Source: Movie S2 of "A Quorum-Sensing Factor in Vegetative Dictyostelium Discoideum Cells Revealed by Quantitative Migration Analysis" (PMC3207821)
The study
The authors use multisite time-lapse microscopy and automated tracking of cell centroids to measure the spontaneous, undirected movement of growing Dictyostelium amoebae (strain DH1, in HL5 growth medium on glass coverslips). They test how cell density, time since plating, conditioned medium and perfusion with fresh medium bear on this movement.

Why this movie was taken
It places two conditions at the same cell density side by side, matching the example tracks of one figure: cells under a slow perfusion flow of medium (30 mL/h) and cells without flow. The panels carry no condition label; the order in the figure suggests flow on the left and no flow on the right, but this is not stated. Unstained cells, transmitted light (the methods give phase contrast, 4x objective); no fluorescent marker. One frame every 30 s; the printed clock (h:min:s) runs from 00:00:00 to 02:29:30. Scale bar 50 µm.

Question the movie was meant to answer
How do the cells move in each of the two conditions, and is there any difference between the panels?

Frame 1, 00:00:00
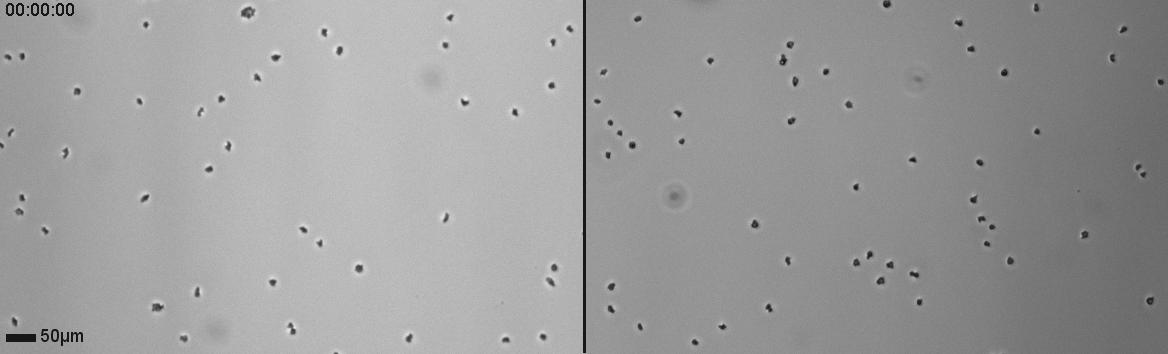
These are vegetative Dictyostelium amoebae, solitary cells growing in HL5 and crawling over bare glass. From other work, Arp2/3-driven actin polymerization pushes out pseudopods and the macropinocytic cups that axenic strains feed with, while myosin II contracts the rear and weak, integrin-like adhesions provide grip. With no imposed chemoattractant gradient, each cell should pick its own direction, persist for some minutes, then turn. Growing cells also secrete proteins that report local density and, in some cases, alter motility. Perfusion should dilute such factors, whereas still medium lets them build up, so comparing the panels at matched density asks whether cells tune their crawling to what they release. Flow also renews nutrients and could drag on cells, which would show as a shared downstream bias.

At time zero both populations are sparse, roughly 40 to 50 attached cells per panel, mostly several cell diameters apart, so secreted molecules rather than contact would have to link most of them. There is no streaming or aggregation, as expected of fed cells. Most are compact, about 10 to 15 µm across, some angular or notched, consistent with short protrusions. The few close pairs may be recent daughters or chance neighbours. One frame cannot reveal speed, direction or which panel is perfused.

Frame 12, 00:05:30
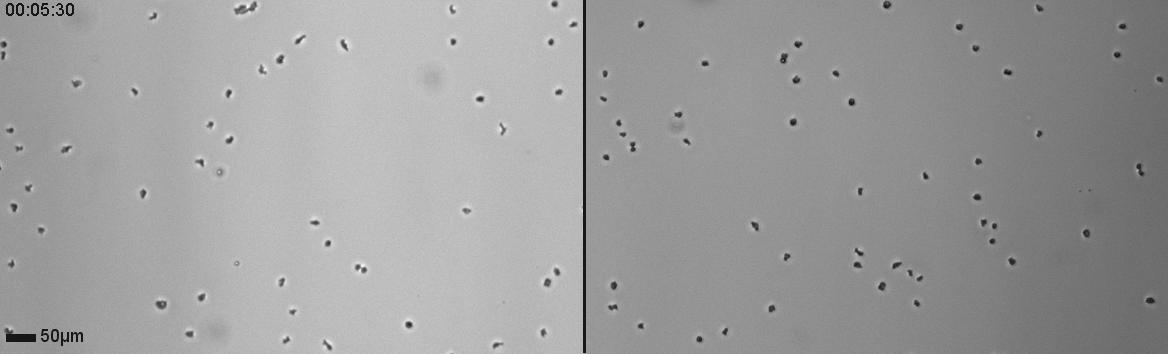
The amoebae crawl with visibly different vigour in the two panels. In the left, many cells cover 15 to 40 µm in 5.5 min, roughly 3 to 7 µm/min. They repeatedly stretch, fork and become compact again within 30 to 60 s, consistent with competing pseudopods being extended and retracted, although some cells barely advance. In the right, most cells stay rounder and within about 10 µm of their start; one that moves some 35 µm shows that adhesion and the motility machinery are not generally disabled there.

Neighbours in the left panel head in different directions, so there is no evident downstream bias and passive drag is unlikely to explain their faster displacement. If the left is the perfused side, dilution of a secreted inhibitor would fit, but the panels alone cannot establish this.

In each panel one compact cell becomes two smaller adjacent bodies, probably cytokinesis, as expected of growing cells.

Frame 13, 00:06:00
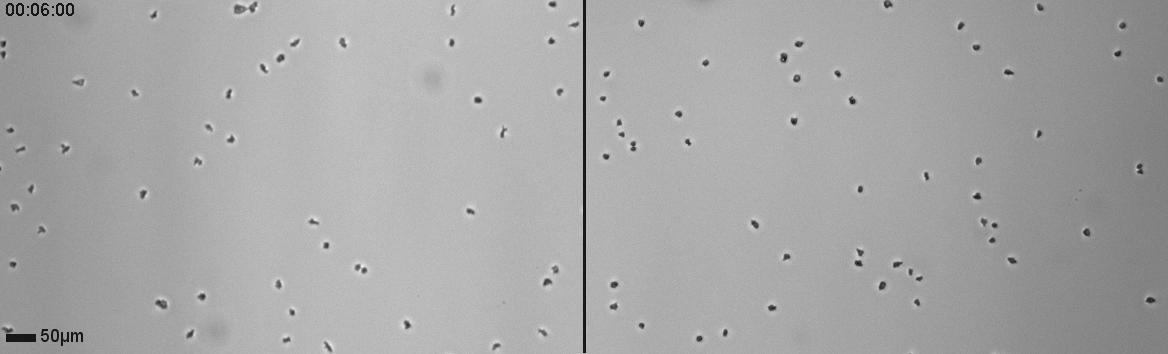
The slower amoebae in the right panel are not quiescent: their actin cortex keeps remodelling, but this produces little travel. Within 30 s a notched, lobed cell there fills in to a blunter outline, a round one becomes angular, and an elongated one shortens and thickens, while each stays within a few micrometres of its place. Small pseudopods or macropinocytic cups, extended and withdrawn before the body follows, would probably give this pattern; phase contrast at this magnification cannot tell them apart. So the low displacement may reflect protrusions that fail to persist or gain traction, rather than an absence of protrusion.

In the left panel some cells stretch or fork more, and a few shift by about 5 to 8 µm, part of which may be shape change rather than translocation. Neighbours still show no shared drift. The touching pair near the right panel's left edge remains together; these are daughters, because the cell was a single round body that elongated and then pinched at its middle over the preceding two minutes.

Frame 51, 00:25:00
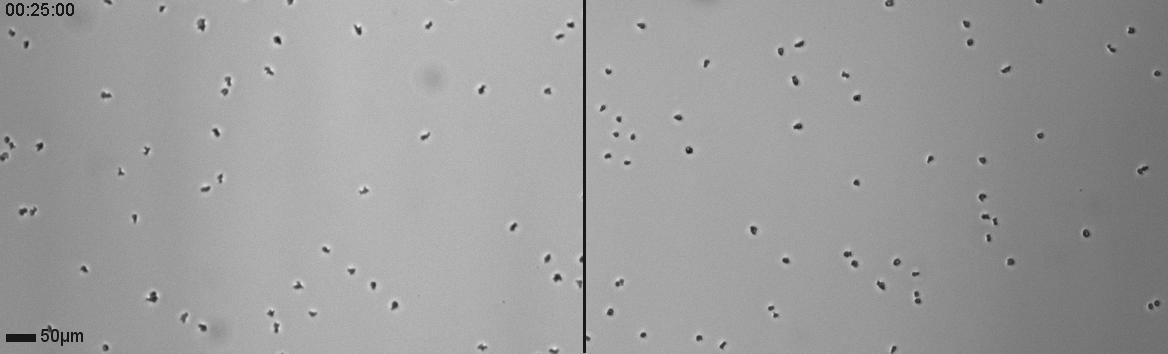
The motility gap has now lasted 25 min, and cell division does not track it, so slow crawling on the right is unlikely to mean sick or starving cells. There, most amoebae stay within about 10 µm of where they were 19 min ago, still changing outline, while two compact cells elongate and pinch into adjacent small bodies. The daughters near the left edge have come apart by about 40 µm, so some of these cells can still gain traction. A round, bright-centred body that had been riding on one cell comes loose there, drifts at about 70 µm/min and lodges against a second cell by 12:00. It is probably an unattached cell, and its drift shows that the medium moves a little in that panel too.

In the left panel, a cell divides within 3 min of the last frame. Its daughters stay near each other for some ten minutes, then crawl apart to about 80 µm, with forked and elongated outlines. Several others net 100 to 130 µm, 5 to 7 µm/min, by winding routes. In other work, pseudopods that split from the old front give fairly straight zigzag runs and newly placed ones break them (PMC2668753), so both probably contribute. Yet a large, lobed cell nearby remodels vigorously and moves little, perhaps through macropinocytic ruffling. Headings still differ, arguing against flow drag.

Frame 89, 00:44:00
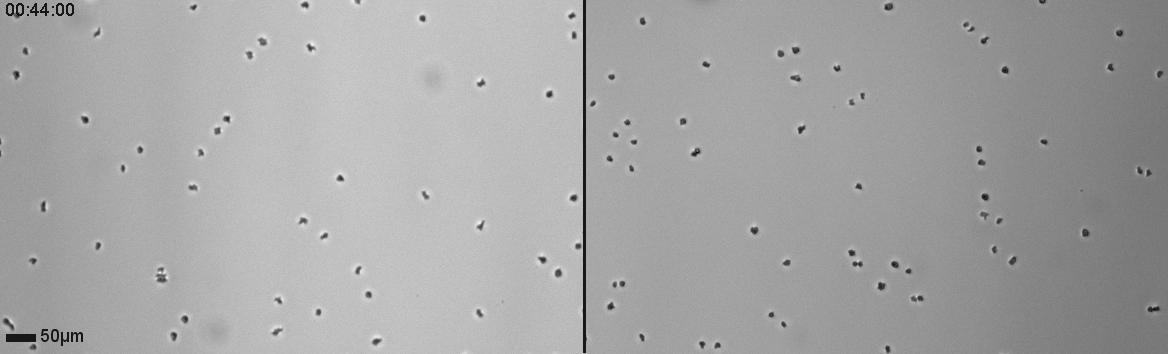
Failure of displacement to accumulate still defines the right-hand population, while its cell cycle keeps running. Most amoebae there end within about 10 µm of their position 19 min ago despite continual reshaping, yet several divide; one splits between 37:30 and 41:00, leaving daughters about 20 µm apart. Slowness is not absolute: one cell crawls about 80 µm, more than half of it in the first 8 min, and stops beside a neighbour. The machinery for persistent crawling is therefore present but rarely engaged, probably through weaker polarity or traction.

The bright-centred doublet stays joined throughout while its two bodies change relative orientation. It is not a stalled division: the round body arrived from the medium and attached, and it is now carried about as its partner reshapes. Adjacent bodies alone therefore do not prove division.

In the left panel, cells repeatedly cover 70 to 100 µm or more in opposing directions, some by winding routes, again arguing against drag. One reaches the large, slow cell, probably by chance.

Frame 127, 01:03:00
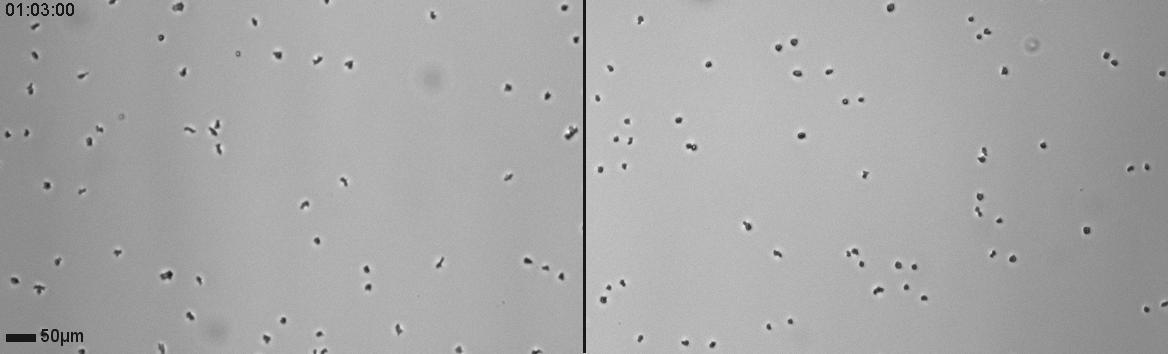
The left-hand amoebae explore as persistent walkers that sometimes stall or turn. One crawls roughly 110 µm in 12.5 min, then doubles back about 25 µm, while a neighbour nets a similar distance over 19 min in nearly the opposite direction, which again argues against drag. Not every cell travels: one curls and straightens its way about 20 µm out and back, and another rounds up for several minutes and slows. The large lobed cell remains in place while its smaller partner moves away, so their contact is transient.

In the right panel most cells still end within about 10 to 20 µm of their start. Three touching pairs, possibly daughters, come apart, but only to about 30 µm, whereas daughters in the left panel dispersed to about 80 µm. Two cells move in another way: near 0:48 one is displaced about 35 µm and another about 27 µm within a single 30 s step, both roughly the way the loose body had drifted, while their neighbours stay put. Crawling cells there rarely exceed 6 µm in that time, so these two probably lost their grip, slid and re-attached. The second slides toward a neighbour it later reaches, so proximity need not mean kinship. Poor adhesion may thus add to poor travel in this panel.

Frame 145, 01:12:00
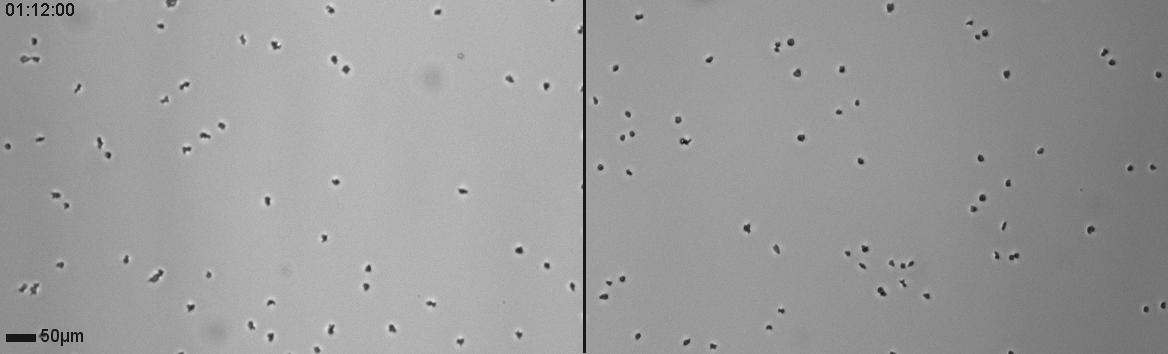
The left-hand amoebae keep turning protrusion into travel, and not by being pushed along. One crawls about 75 µm in 9 min, mostly in the last 4 to 5 min, so its speed comes in bursts, and a second covers about 60 µm. A small floating body, probably a detached cell or debris, drifts the other way at roughly 40 µm/min. The right panel had a similar drifter, so slow movement of the medium does not identify the perfused side, but the opposing paths argue against drag. A third cell travels about 70 µm across that line while others barely move. Near the left edge two cells that had been separate meet and stay in contact for several minutes; their dumbbell outline now, with a thin bridge, is probably the pair pulling apart rather than cytokinesis.

In the right panel most cells still remodel in place, and two compact cells elongate and pinch in two between about 1:09 and 1:12. Two more are displaced about 18 and 25 µm in single 30 s steps, again probably slips. A touching pair parts to about 60 µm, so dispersal is slow rather than capped. In the bright-centred doublet, the round passenger moves from one side of its host to the other.

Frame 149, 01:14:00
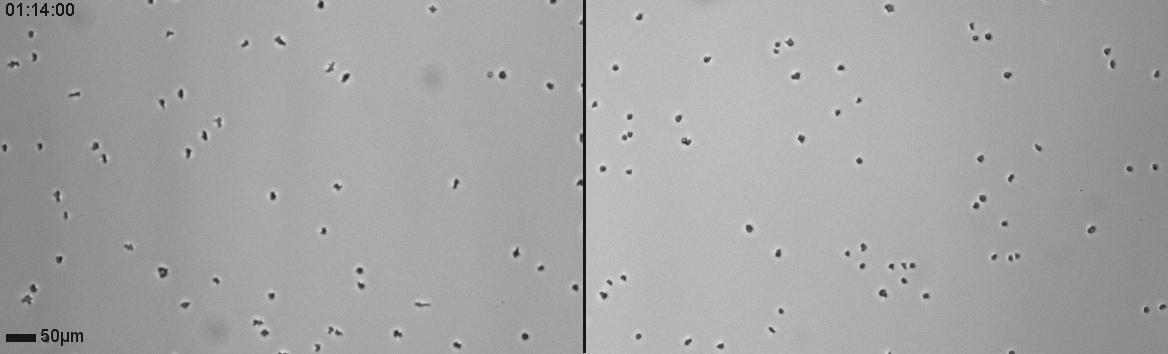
Left-hand amoebae turn protrusion into traction, even to break a contact. The two cells near the left edge that looked like a dumbbell crawl apart, from about 20 to 35 µm, drawing out and snapping the bridge between them; both were separate cells before they met, so this is neighbours parting. Several cells travel 13 to 19 µm in these 2 min, in differing directions. The drifting body covers about 57 µm and darkens as though settling into focus. The attached cell it approaches moves some 14 µm against that drift. Another suspended body appears for only one frame, so medium above the glass probably moves faster; such bodies have crossed the right panel too, so this does not mark either side as perfused.

A right-hand cell shows where travel is lost: it extends a lobe, stretches to about 18 µm within 60 s, then shortens, netting only about 3 µm. Its protrusion forms but the advance is not kept, suggesting weak polarity or grip. The doublet's partner draws in its arm and curls, keeping its round passenger.

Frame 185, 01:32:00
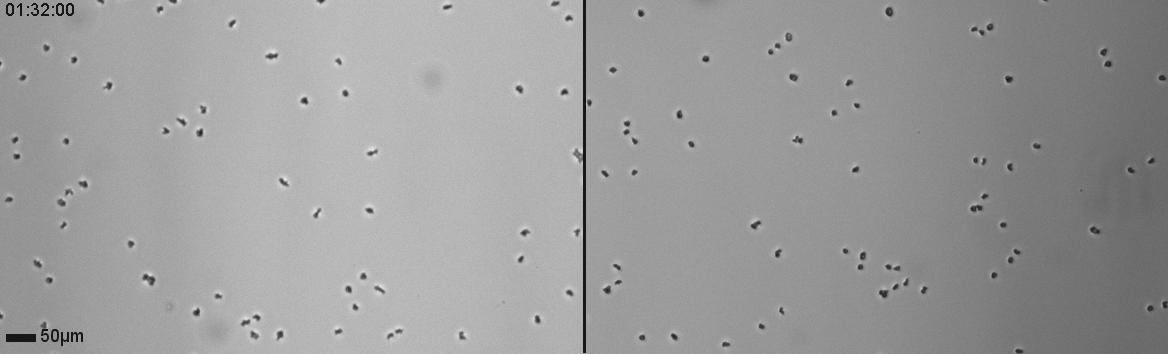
Division gives a matched test of motility, because in both panels a cell splits early in this interval and only the left-hand daughters disperse. On the right, a cell elongates into a dumbbell at 1:17 and is two bodies by 1:20, but its daughters are still only about 20 µm apart 12 min later, one touching an older neighbour. A second divides around 1:26 with similarly little separation. On the left, a compact cell divides between 1:20 and 1:23, and its daughters reach about 55 µm by 1:32.

Cells on the right can move but do not sustain a heading: one near the first division follows a winding path of roughly 100 µm yet nets only about 18 µm, suggesting unstable polarity. A left-hand cell instead crawls about 150 µm in 15 min, while a neighbour nets about 65 µm nearly oppositely.

The round passenger of the right-hand doublet comes loose at about 1:20 after more than an hour and drifts off at roughly 65 µm/min, in the direction by which it had arrived; its host goes on reshaping as a single cell. The left-hand drifter's path bends and it moves at roughly 25 to 50 µm/min. Slow currents near the glass thus exist in both panels.

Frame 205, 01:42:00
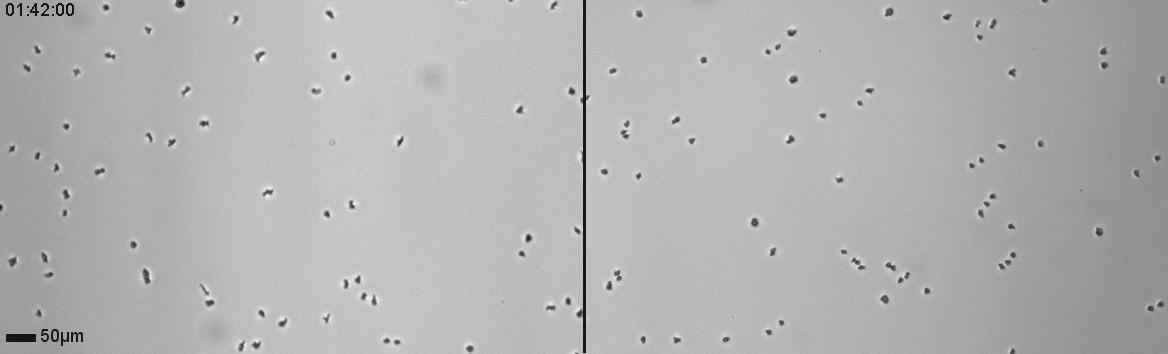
The gap in motility persists: over these 10 min the typical net displacement is about 20 µm on the left and 8 µm on the right. Many left-hand amoebae net 20 to 40 µm and the farthest about 50 µm, with headings still mixed; none repeats the earlier 150 µm run, but that was exceptional.

Most right-hand cells again end within about 10 µm of their start. Two crawl about 37 µm, one of them by a steady path, so sustained travel is possible there. A third barely moves for 6 min, then lies about 30 µm away in the very next frame and stays there. No cell in either panel crawls that fast, so it probably lost its hold, was carried by the medium and re-attached, which points to weak adhesion as well as weak polarity. Meanwhile a broad cell becomes two-lobed, then star-shaped, yet nets only about 12 µm, probably because its protrusions compete.

Right-hand contacts are loose: two cells about 39 µm apart meet for roughly 3 min, then part to about 26 µm. One touching pair also opens to about 18 µm, without dispersing farther.

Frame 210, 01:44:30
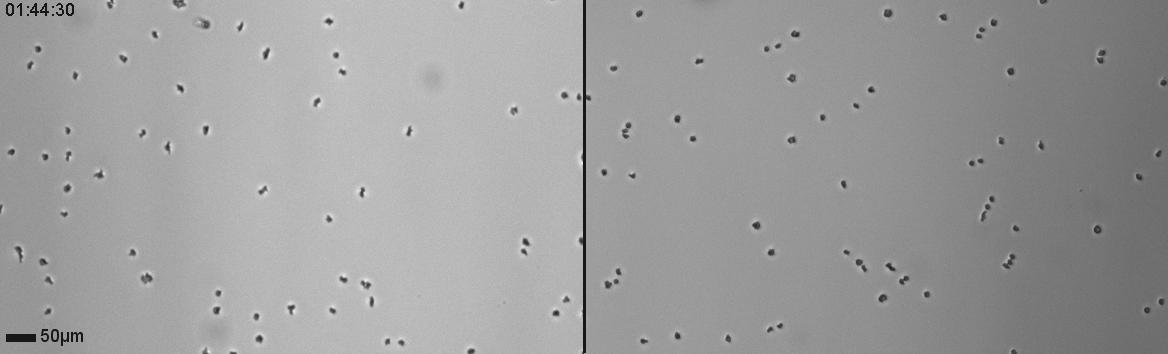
Left-hand amoebae still turn protrusion into fast travel: at least five net about 23 to 28 µm in 2.5 min, roughly 10 µm/min, while the typical cell nets about 10 µm. Most of these fastest cells happen to head toward the divider. Neighbours move 10 to 14 µm the opposite way and one crawls about 18 µm across that line, so a uniform push is unlikely, though so short an interval cannot exclude a weak bias.

Most right-hand cells net 10 µm or less. In a trio there, the lowest cell goes from wedge-shaped to blunt to drawn-out while touching its neighbour, yet nets only about 5 µm, consistent with fronts that form without becoming dominant. Another pair closes from about 24 to 12 µm, so contacts still form locally.

A blurred suspended body crosses the left panel for one frame. Similar bodies have crossed the right, so these sightings do not tell which side is perfused.

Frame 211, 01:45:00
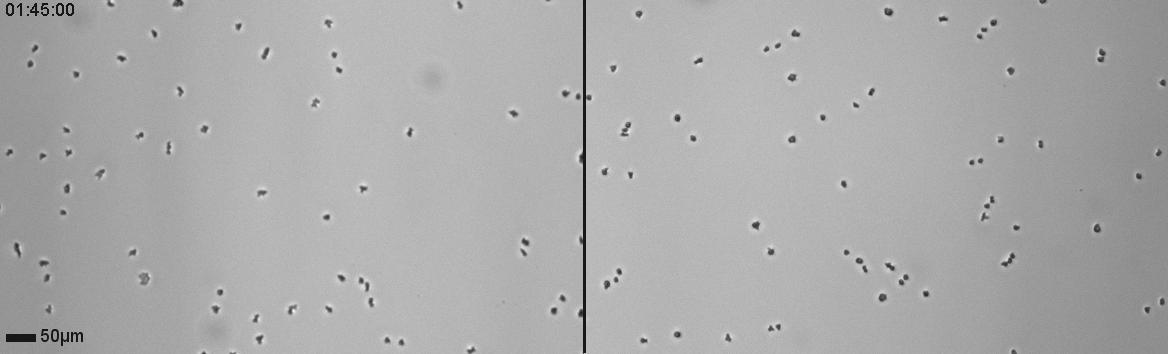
Right-hand amoebae are still building new fronts that compete with existing ones instead of carrying the cell forward. In the trio with the drawn-out lowest cell, that cell puts out a side arm of roughly 5 to 8 µm and becomes three-pronged, while its centre shifts only about 2 µm. A protrusion of that size within 30 s argues against a general failure of actin assembly and fits unstable polarity, although weak grip could contribute. The cell at the trio's other end changes from round to two-lobed and a pointed cell nearby becomes notched. I would not call either division, because another neighbour goes from two-lobed to blunt over the same 30 s.

In the left panel, several cells shift about 5 to 8 µm with mixed headings, though part of that may be reshaping. A large one near the lower left spreads into a broad, paler, many-lobed form, perhaps by flattening or macropinocytic ruffling, so vigorous remodelling there need not produce travel either.

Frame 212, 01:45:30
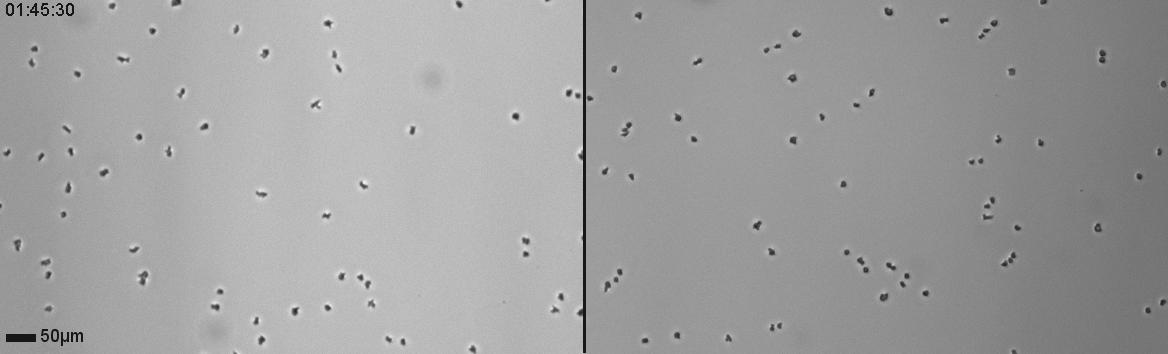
Right-hand amoebae still spend their actin on competing fronts rather than on translocation. The triangular cell puts out a new lobe of about 5 µm and becomes multi-lobed, while its centre shifts only about 2 µm. Its lower neighbour broadens a thin projection into a stubby lobe without following it. In the trio nearby, the lower two cells appear to exchange shapes: the round middle one elongates and becomes lobed as the drawn-out one rounds up, again with shifts of only 1 to 2 µm. Such quick reversal fits pseudopods or macropinocytic cups forming and being withdrawn. A two-lobed body beside them gains a clearer waist, but it could be late cytokinesis or two touching cells.

On the left, the large cell that had spread broad and pale becomes narrower and darker again in place, so its spreading was brief, consistent with reversible flattening or ruffling. Several neighbours shift about 4 to 6 µm with mixed headings, too little over 30 s to separate from reshaping.

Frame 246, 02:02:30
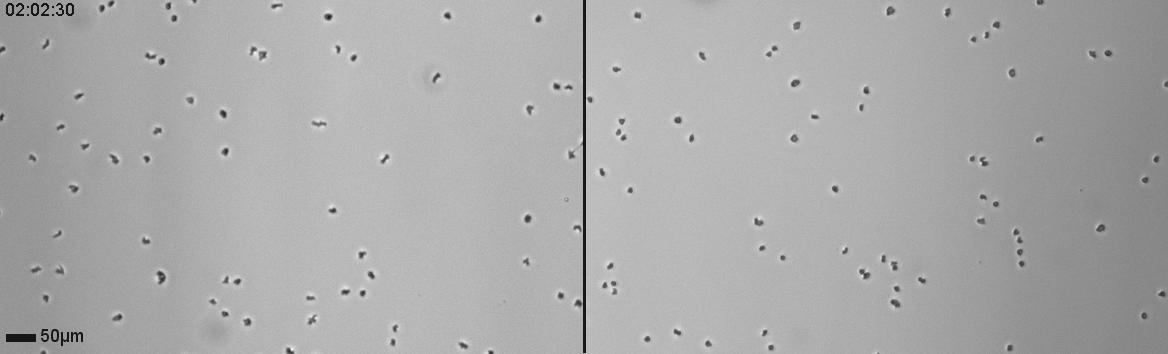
Left-hand amoebae still switch between idling and sustained polarity. One well-isolated cell nets only about 20 µm in 8.5 min, then elongates and crawls about 80 µm in the next 8.5 min, nearly 10 µm/min, as if one front finally outcompetes the others. A second nets about 90 µm on a clearly different heading, while a third moves about 30 µm the opposite way and another ends within about 15 µm of its start. This is hard to explain by a uniform push.

Just over half of the right-hand cells I can follow end within about 10 µm, despite constant reshaping. Three others are displaced about 20 to 29 µm, each within a single 30 s step and otherwise nearly still; neighbours do not move with them, so they probably lost their grip briefly rather than crawled. Near the divider, a large cell rounds up for several minutes and pinches in two between about 1:57 and 1:59, and its daughters stay within about 20 µm. A tight trio not far away opens and closes but remains three cells. Elsewhere another tight trio loosens into a file with a fourth cell, and a touching pair opens to about 25 µm. These cells can therefore release one another, but rarely hold a front long enough to disperse.

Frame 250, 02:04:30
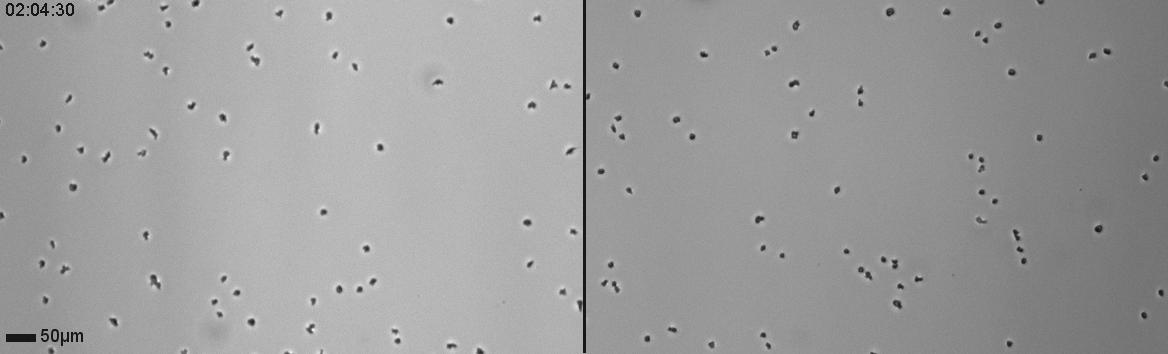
Right-hand amoebae again form and withdraw fronts faster than the body can follow, and this briefly mimics division. One isolated round cell gains a distinct waist by 2:03:30, yet is a single pointed cell by 2:04:30. Another becomes two-lobed and rounds up, and a third turns three-lobed and then compact, each netting about 5 µm or less. A waist in a single frame is therefore weak evidence for cytokinesis. In the trio near the divider, the middle cell stretches and shifts about 10 µm, opening its gap from the lowest cell to about 20 µm without leaving the group.

On the left, several cells net 15 to 20 µm, up to roughly 10 µm/min, with mixed headings, and one close pair opens from about 19 to 38 µm. Yet one cell stretched between opposite ends reorients by about 90° within a minute and gains little ground, probably because competing fronts are replaced. Front competition thus occurs on both sides; on the left it more often resolves into travel.

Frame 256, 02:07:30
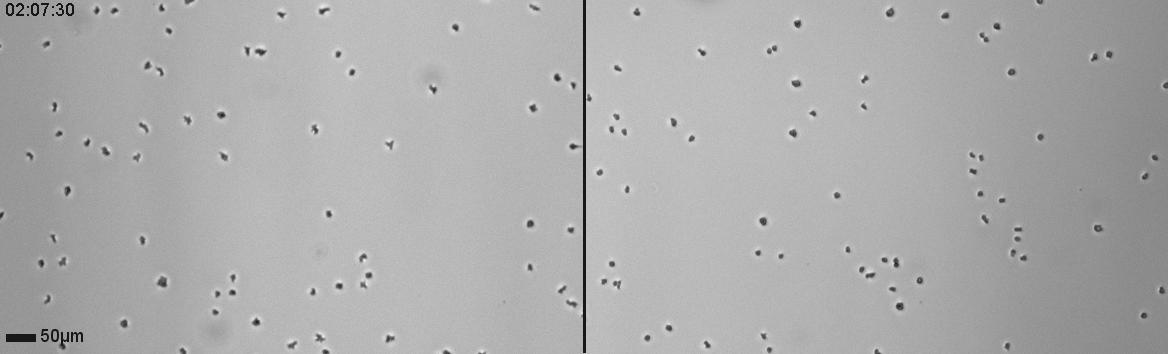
Right-hand amoebae keep starting a second front and then absorbing it, so reshaping outpaces travel. One cell near the divider grows a lobe, holds a clear waist for about a minute, and by 2:07:30 is a single compact cell that has netted only about 6 µm. Even a waist lasting more than one frame is therefore not enough to call cytokinesis. A smaller cell below it stretches thin and shortens almost in place. Travel is still possible: the upper member of one close pair moves about 18 µm, mostly late, opening their gap from roughly 20 to 44 µm.

On the left, the best movers again keep their advance: one nets about 26 µm, nearly 9 µm/min, while another goes about 17 µm in roughly the opposite direction. A two-lobed body lower down rounds into one large compact cell as it shifts about 15 µm, probably withdrawing a lobe, though two overlapping cells are hard to exclude.

